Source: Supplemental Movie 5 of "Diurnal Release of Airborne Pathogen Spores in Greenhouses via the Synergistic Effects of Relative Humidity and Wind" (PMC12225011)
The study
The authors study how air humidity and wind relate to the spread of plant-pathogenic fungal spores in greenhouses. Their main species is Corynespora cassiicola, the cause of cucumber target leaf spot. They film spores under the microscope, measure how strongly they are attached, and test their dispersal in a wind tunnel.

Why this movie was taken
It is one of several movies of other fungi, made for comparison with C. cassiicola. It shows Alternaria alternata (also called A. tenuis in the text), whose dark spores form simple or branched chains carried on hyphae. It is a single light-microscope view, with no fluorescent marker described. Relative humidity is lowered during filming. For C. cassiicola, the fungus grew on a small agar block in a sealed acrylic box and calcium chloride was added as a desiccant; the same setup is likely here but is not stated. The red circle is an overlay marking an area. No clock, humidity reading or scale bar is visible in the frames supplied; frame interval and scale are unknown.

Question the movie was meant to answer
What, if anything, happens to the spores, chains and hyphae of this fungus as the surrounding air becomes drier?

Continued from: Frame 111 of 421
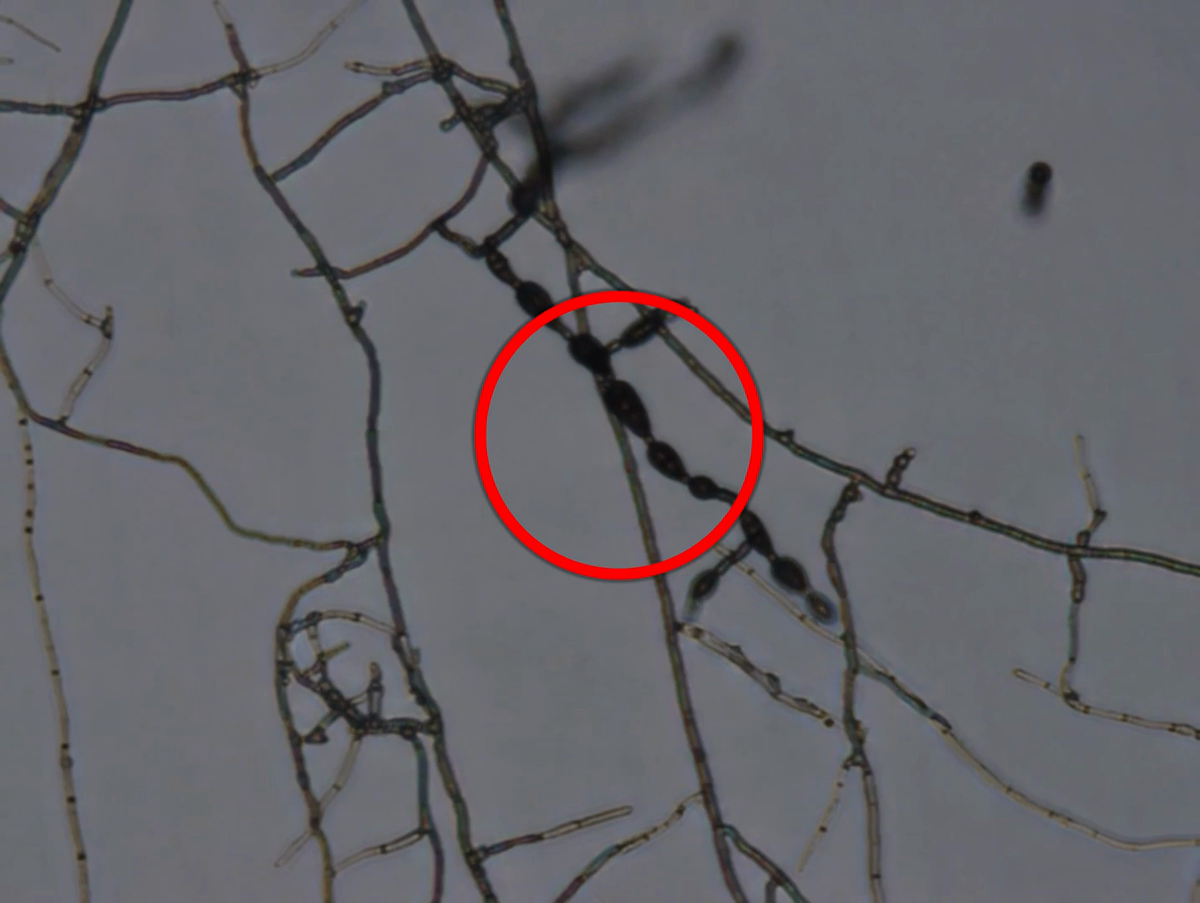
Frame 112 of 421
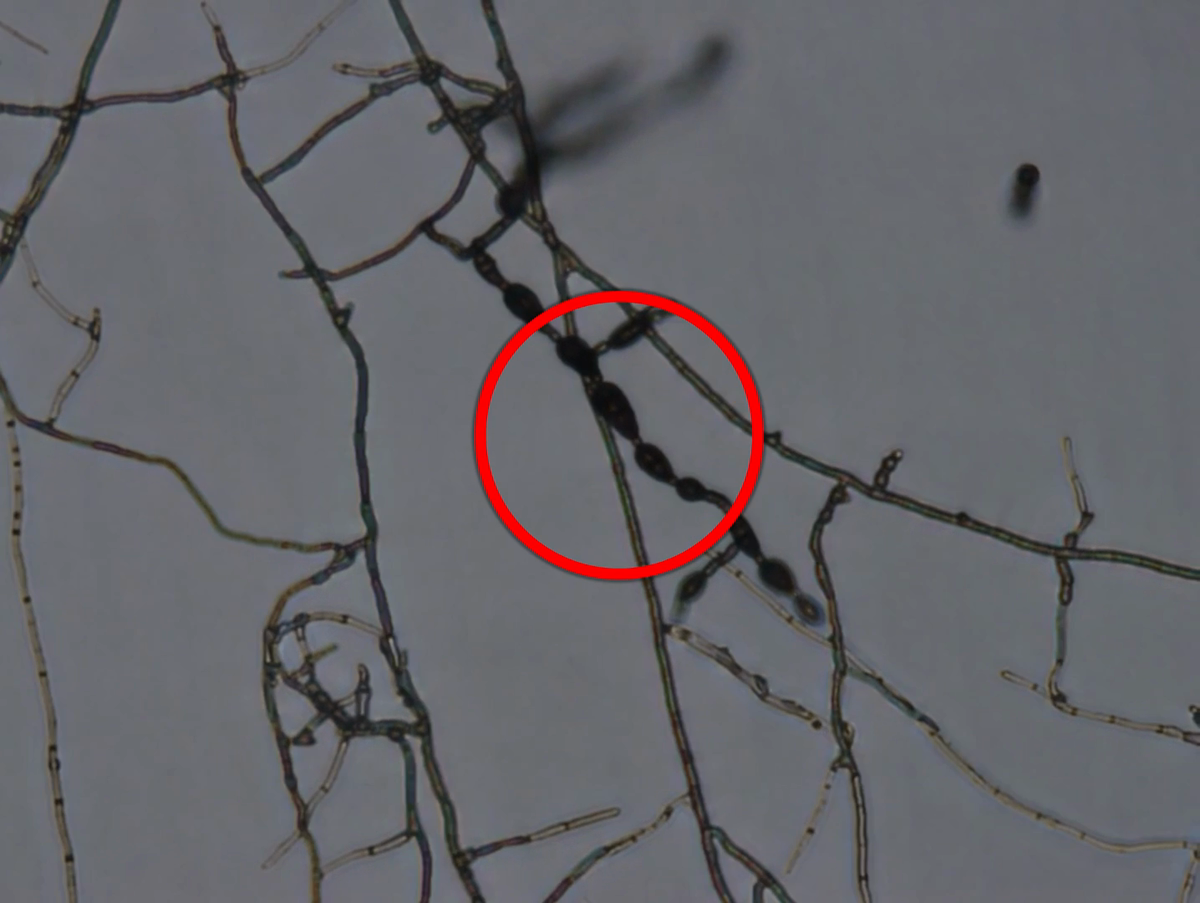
The colony shows no visible drying response. The view swings most of the way back, undoing about two thirds of the previous step, and again the anchored hyphae, the circled chain, the free-standing aerial chain and the isolated round body all move together by nearly the same amount. A jump followed at once by a return fits a knock or nudge to the stage or sample that is now settling, and makes a simple cut in the recording less likely.

Measured against the hyphae beneath it, the chain keeps its bends, plump conidia, joined necks and both side branches, and neither its outer end nor its side branches swing separately.

The aerial chain shows no extra sway, so the disturbance was probably gentle. The necks therefore hold through it, but it is a weak test of attachment and says little about dry air.

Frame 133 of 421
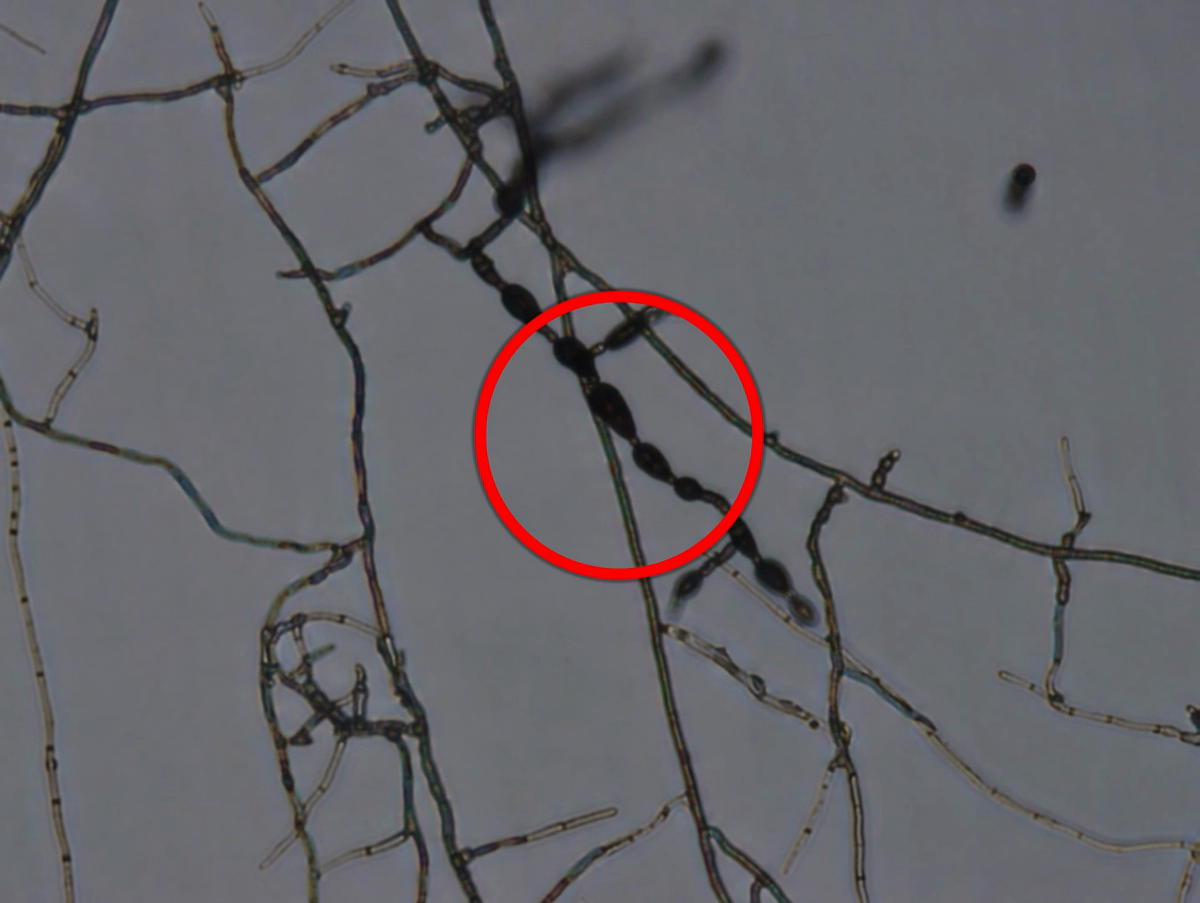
The mycelium now begins to lose its smooth form, though no spore comes loose. Along many hyphae the fine tints shift from segment to segment, and near the end of the interval one hypha that crosses beside the chain's base develops a pale, unevenly lit stretch where it had been uniform. Such tints probably arise from interference or refraction at thin walls and surface films, so thinning of the cells or of a water film could alter them; the fact that neighbouring segments change differently argues against a simple focus change. Most hyphae still keep nearly their full width and course.

The chains are moving too. The isolated body's tail turns about another 7°, faster than before, while the aerial chain stops creeping outward. Within the circled chain, the outer conidia, the lower side branch and the conidium nearer the base each shift by a small amount in different directions relative to the hyphae beneath them. A tilt of the sample would move raised structures alike, so local shrinkage or bending is more likely. The larger conidia look very slightly slimmer, but every neck stays joined.

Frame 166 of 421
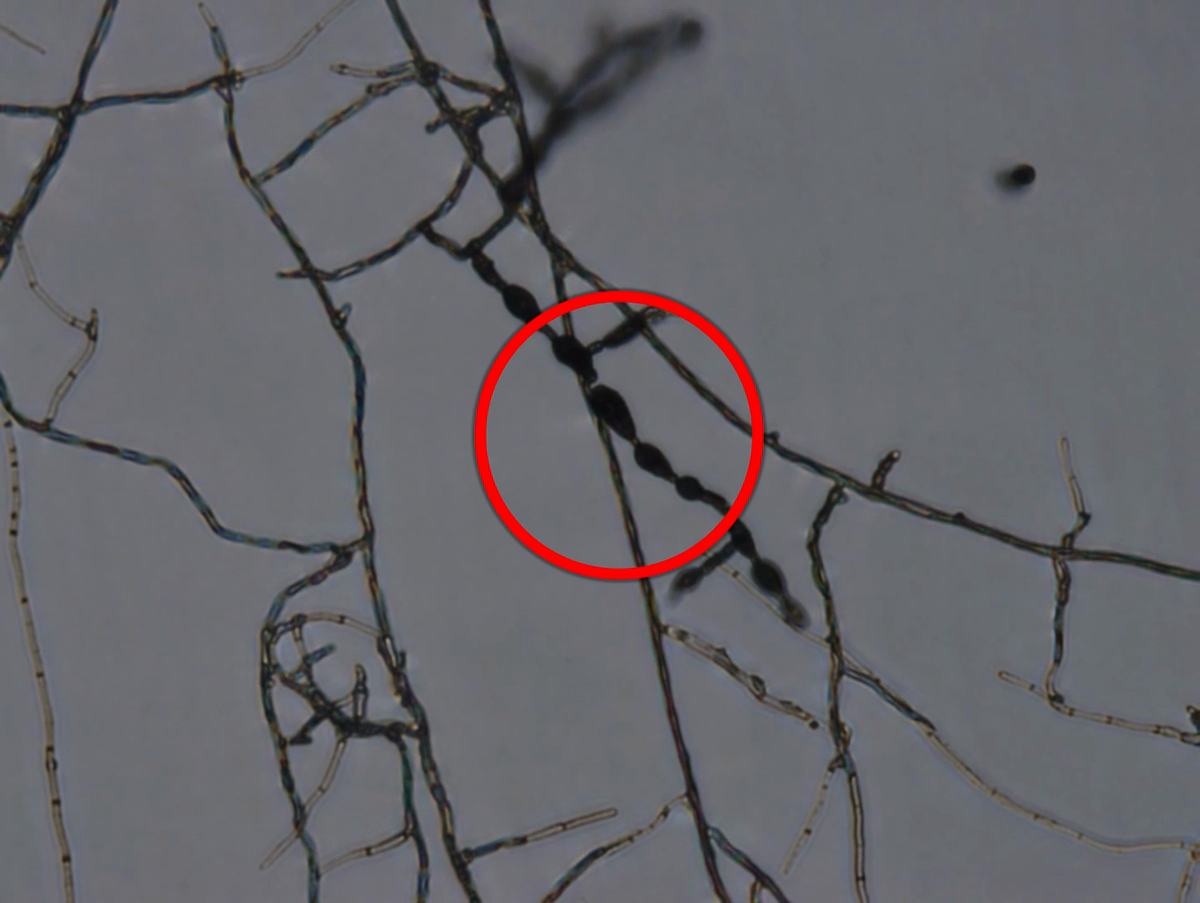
The mycelium now appears to be drying and collapsing, and the strain reaches the spore chains. Many hyphae change from smooth tubes to unevenly pinched, ribbon-like strands, and the long hypha beside the chain loses about a quarter of its width, as expected if cells lose turgor and their walls flatten and twist. The anchored network keeps its course and stays sharp, so the earlier tint shifts were probably early drying rather than defocus.

The free-standing chains move on their own: the aerial chain swings and turns to reveal another arm, then partly swings back, while the isolated body's tail sweeps round by about 45°. That body is therefore probably an upright chain seen end-on. Uneven shrinkage of their stalks could drive both movements.

Inside the circle, a gap opens between two large conidia a little before the middle of the interval and then widens to about a fifth of a conidium's width. The inner conidium draws back toward the chain's base, leaving a small rounded stub, while the outer one hardly moves, so the neck was probably pulled apart as the cells on its inner side shrank. The conidia themselves slim slightly and the outer large one becomes more angular, so even their stiff walls yield a little. The outer spores stay near their places, perhaps held by contact with a hypha, so separation has not yet become dispersal.

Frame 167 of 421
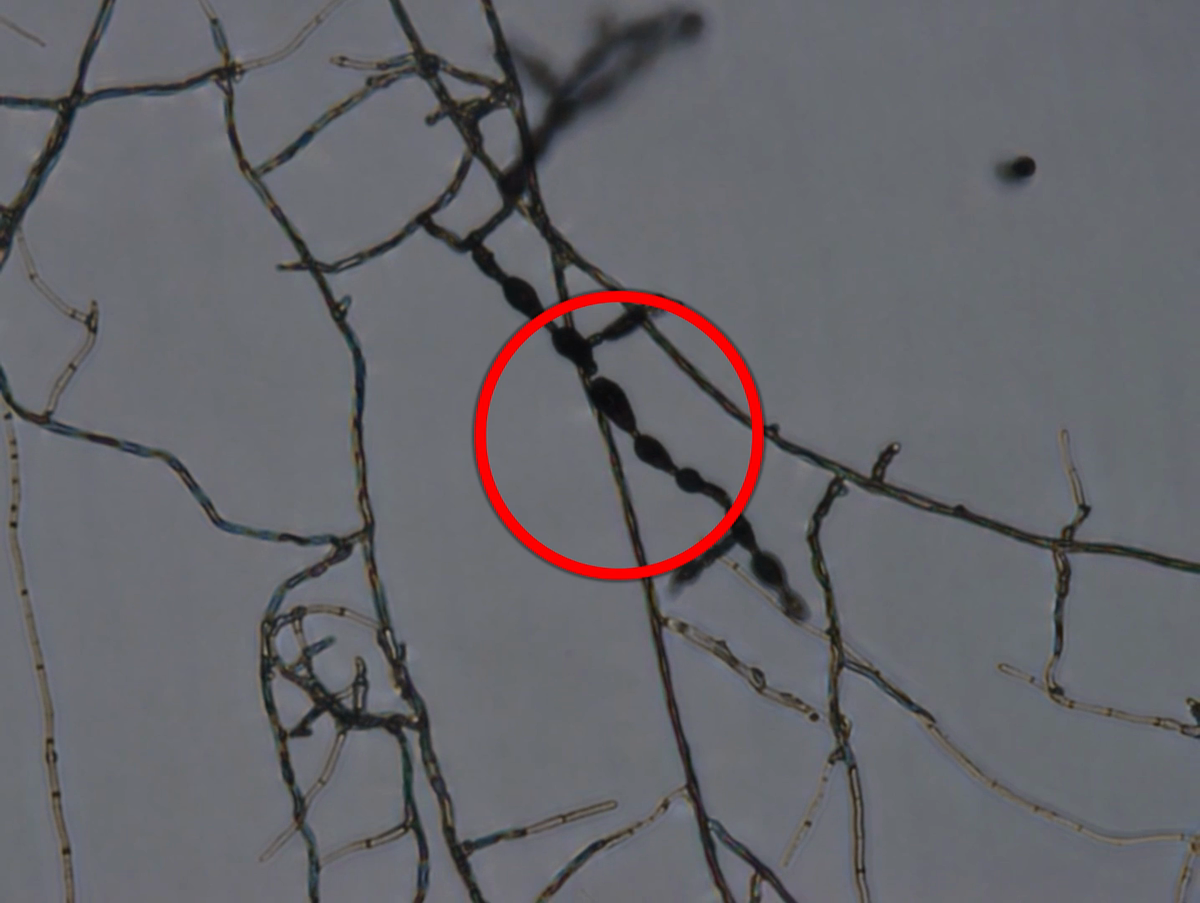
The colony shows no new drying response over this single step. The anchored hyphae, both parts of the circled chain, the aerial chain and the isolated body all shift together by nearly the same small amount, so the sample or stage probably moved again. The hyphae keep their pinched, uneven look, with no recovery of smooth tubes, so the collapse has not reversed.

The useful observation is at the probable break. The gap between the two large conidia neither closes nor clearly widens, and the outer spores move with the mycelium without lagging or turning. If the neck has broken, something still holds that segment, probably contact with the hypha crossing beneath it, where surface adhesion could replace the lost attachment. A thin strand hidden against that hypha would look the same. Either way, the other necks and the side branches stay joined, and no spore leaves the colony here.

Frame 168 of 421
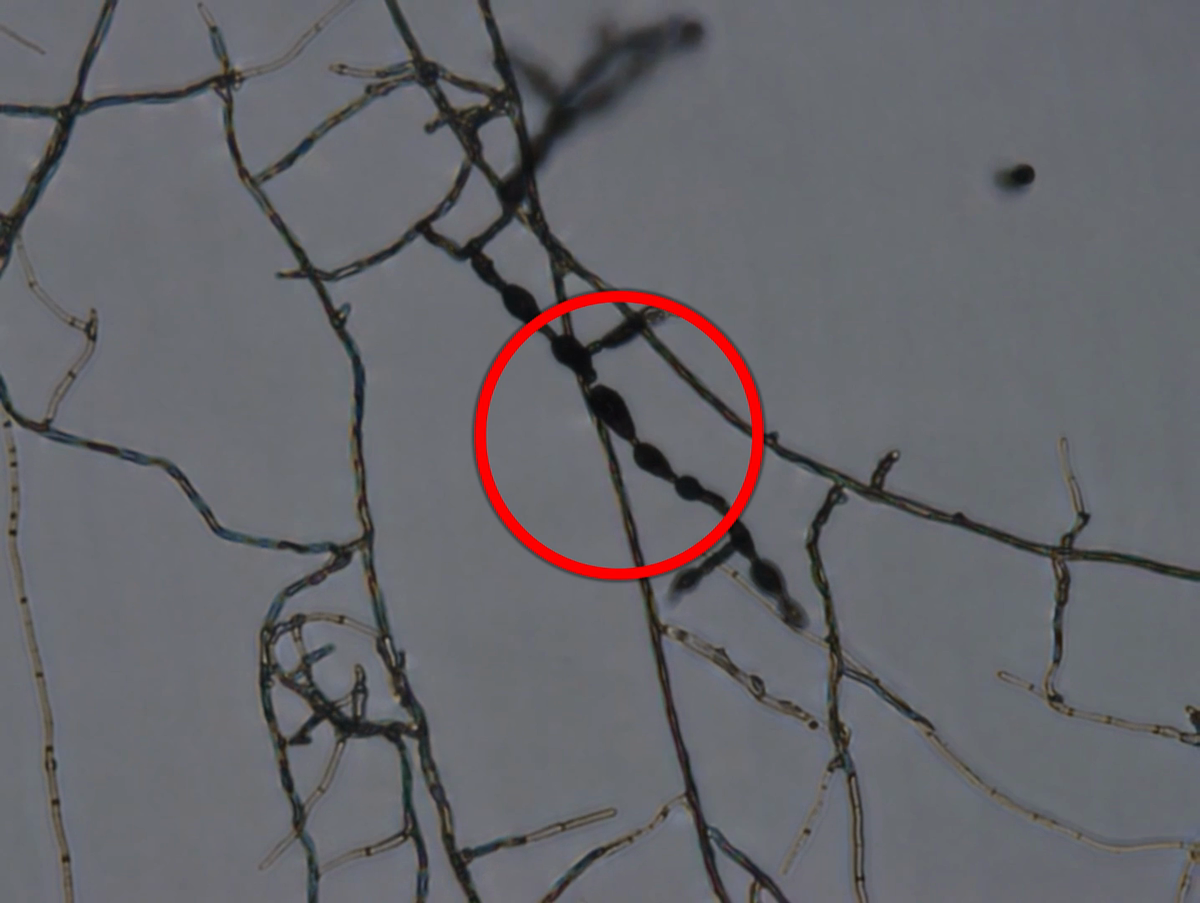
The colony shows no new drying response over this step. The anchored hyphae, both parts of the circled chain, the aerial chain and the isolated body again shift together, this time back almost exactly to where they were before the last step, so the sample or stage was probably knocked for a moment and has settled. The hyphae stay pinched and uneven.

The gap between the two large conidia keeps its width through this small knock, and no bridging neck appears in it, which slightly favours a real break, although the hypha crossing beneath could still hide a thin strand. The outer segment neither turns nor slides away, so something still holds it, probably contact with that hypha. The pale neck of the upper side branch remains joined, its pale tip is again clearly visible, and no spore leaves.

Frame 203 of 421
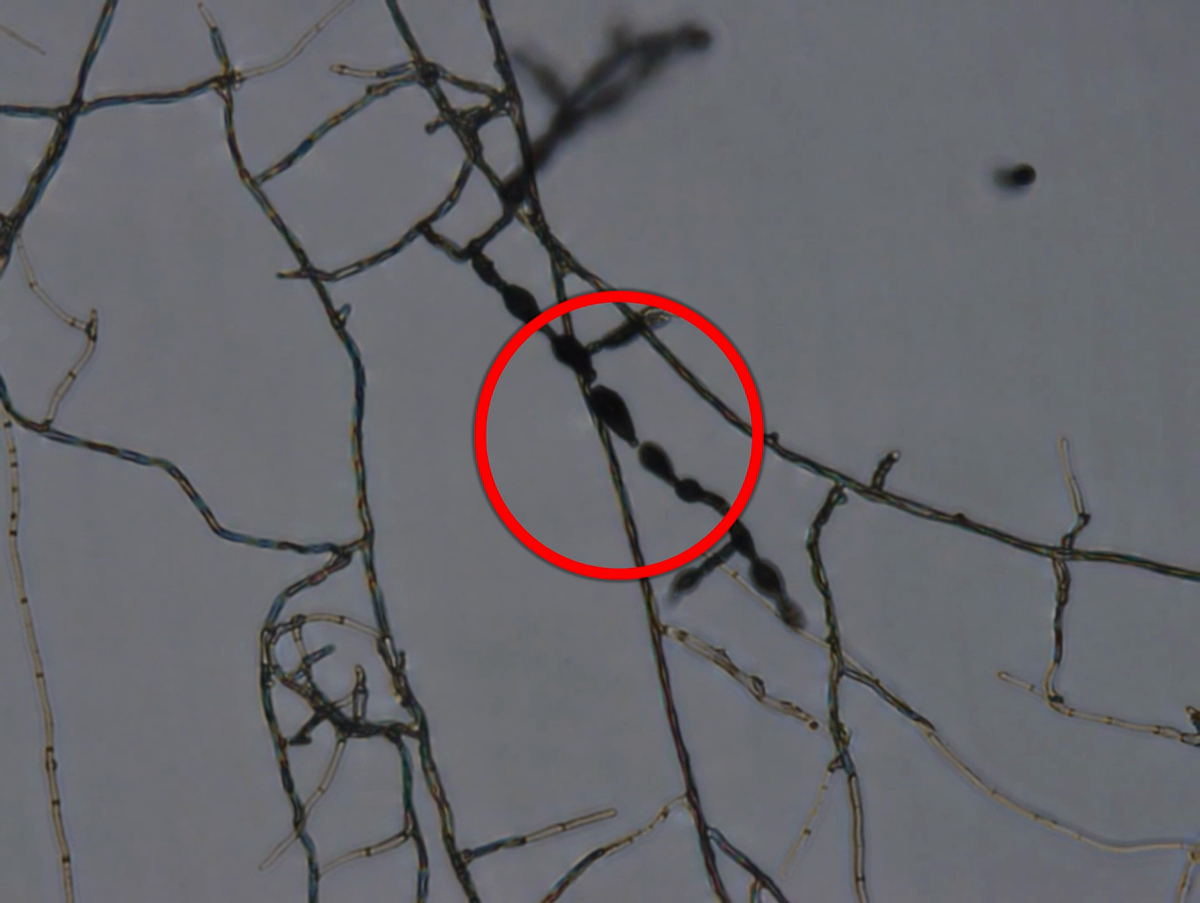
The drying chain breaks at a second neck, and it does so abruptly. The large conidium just beyond the first gap parts from its outer neighbour within a single frame, four frames into this interval, and the new gap then keeps opening, to about a quarter of a conidium's width. Because this gap lies clear of the crossing hypha, background shows through it, so a hidden strand is unlikely; that also makes the first break more convincing.

The large conidium stays nearly put while its neighbour shifts outward, toward the next spore, and the chain's far end hardly moves. That pattern suggests sudden recoil of a neck under tension, rather than the whole outer chain being pulled away. Water loss probably strains the narrow septal junctions until they part, while the spore bodies slim only slightly.

The large conidium now seems cut off on both sides, yet remains in place, probably resting on the hypha. The first gap widens a little as the inner conidium draws back farther, the aerial chain goes on swinging back, and the hyphae stay pinched. Detachment is advancing, but no spore visibly leaves the colony.

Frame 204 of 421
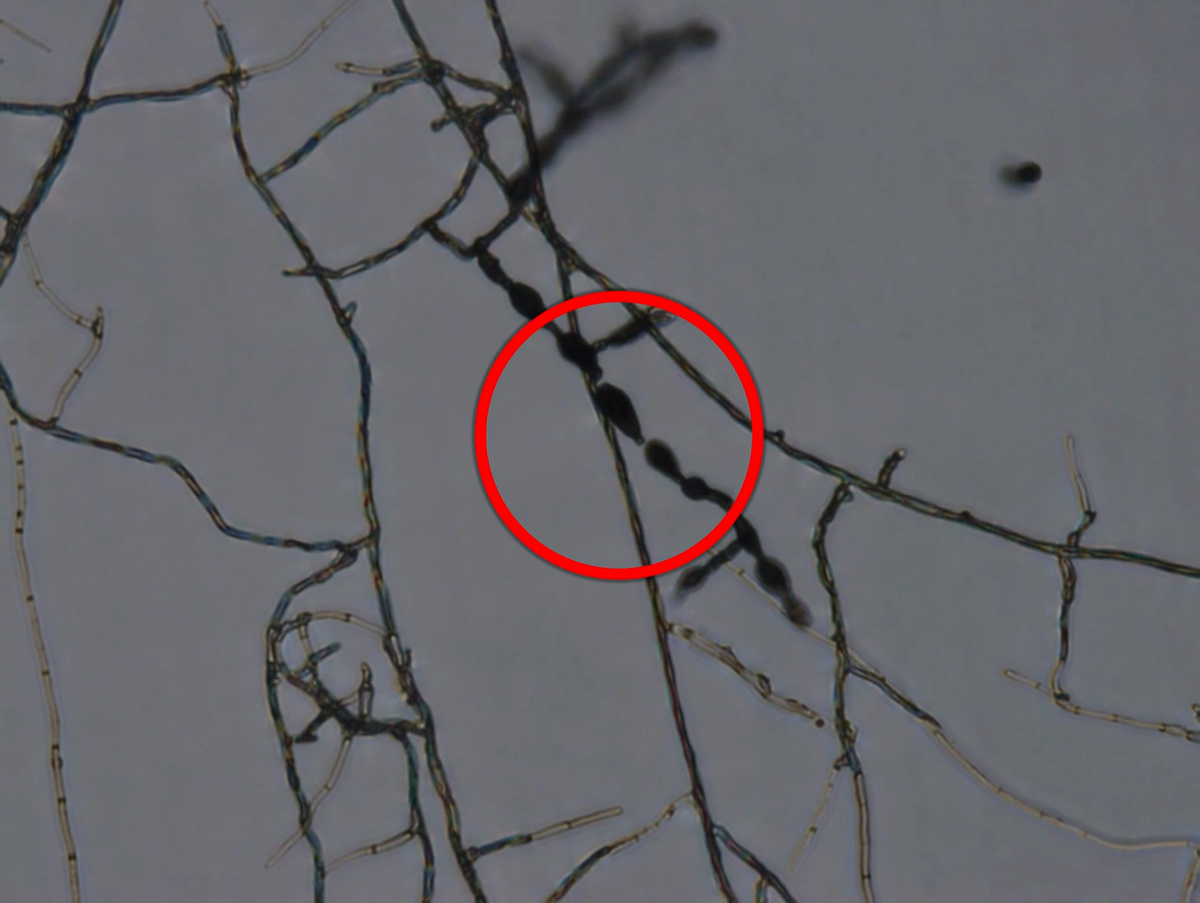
The colony shows no new drying response over this step. The hyphae, every part of the circled chain, the aerial chain and the isolated body shift together by nearly the same small amount, so this is sample or stage movement again. The hyphae stay pinched, and the slightly darker, softer tip of the upper side branch fits a small focus change.

Both probable breaks persist without clearly widening. At the outer one, the large conidium keeps a small pale stub facing the rounded base of its neighbour, so the split probably lies at the junction beyond its beak-like neck rather than through a spore body. In related fungi, conidia part by splitting along the septum between them, and drying strain could open a septum already weakened this way. A very fine thread across this narrow gap remains possible.

The apparently isolated conidium still travels with the hypha beneath it, which suggests surface adhesion is holding it. No spore leaves here.

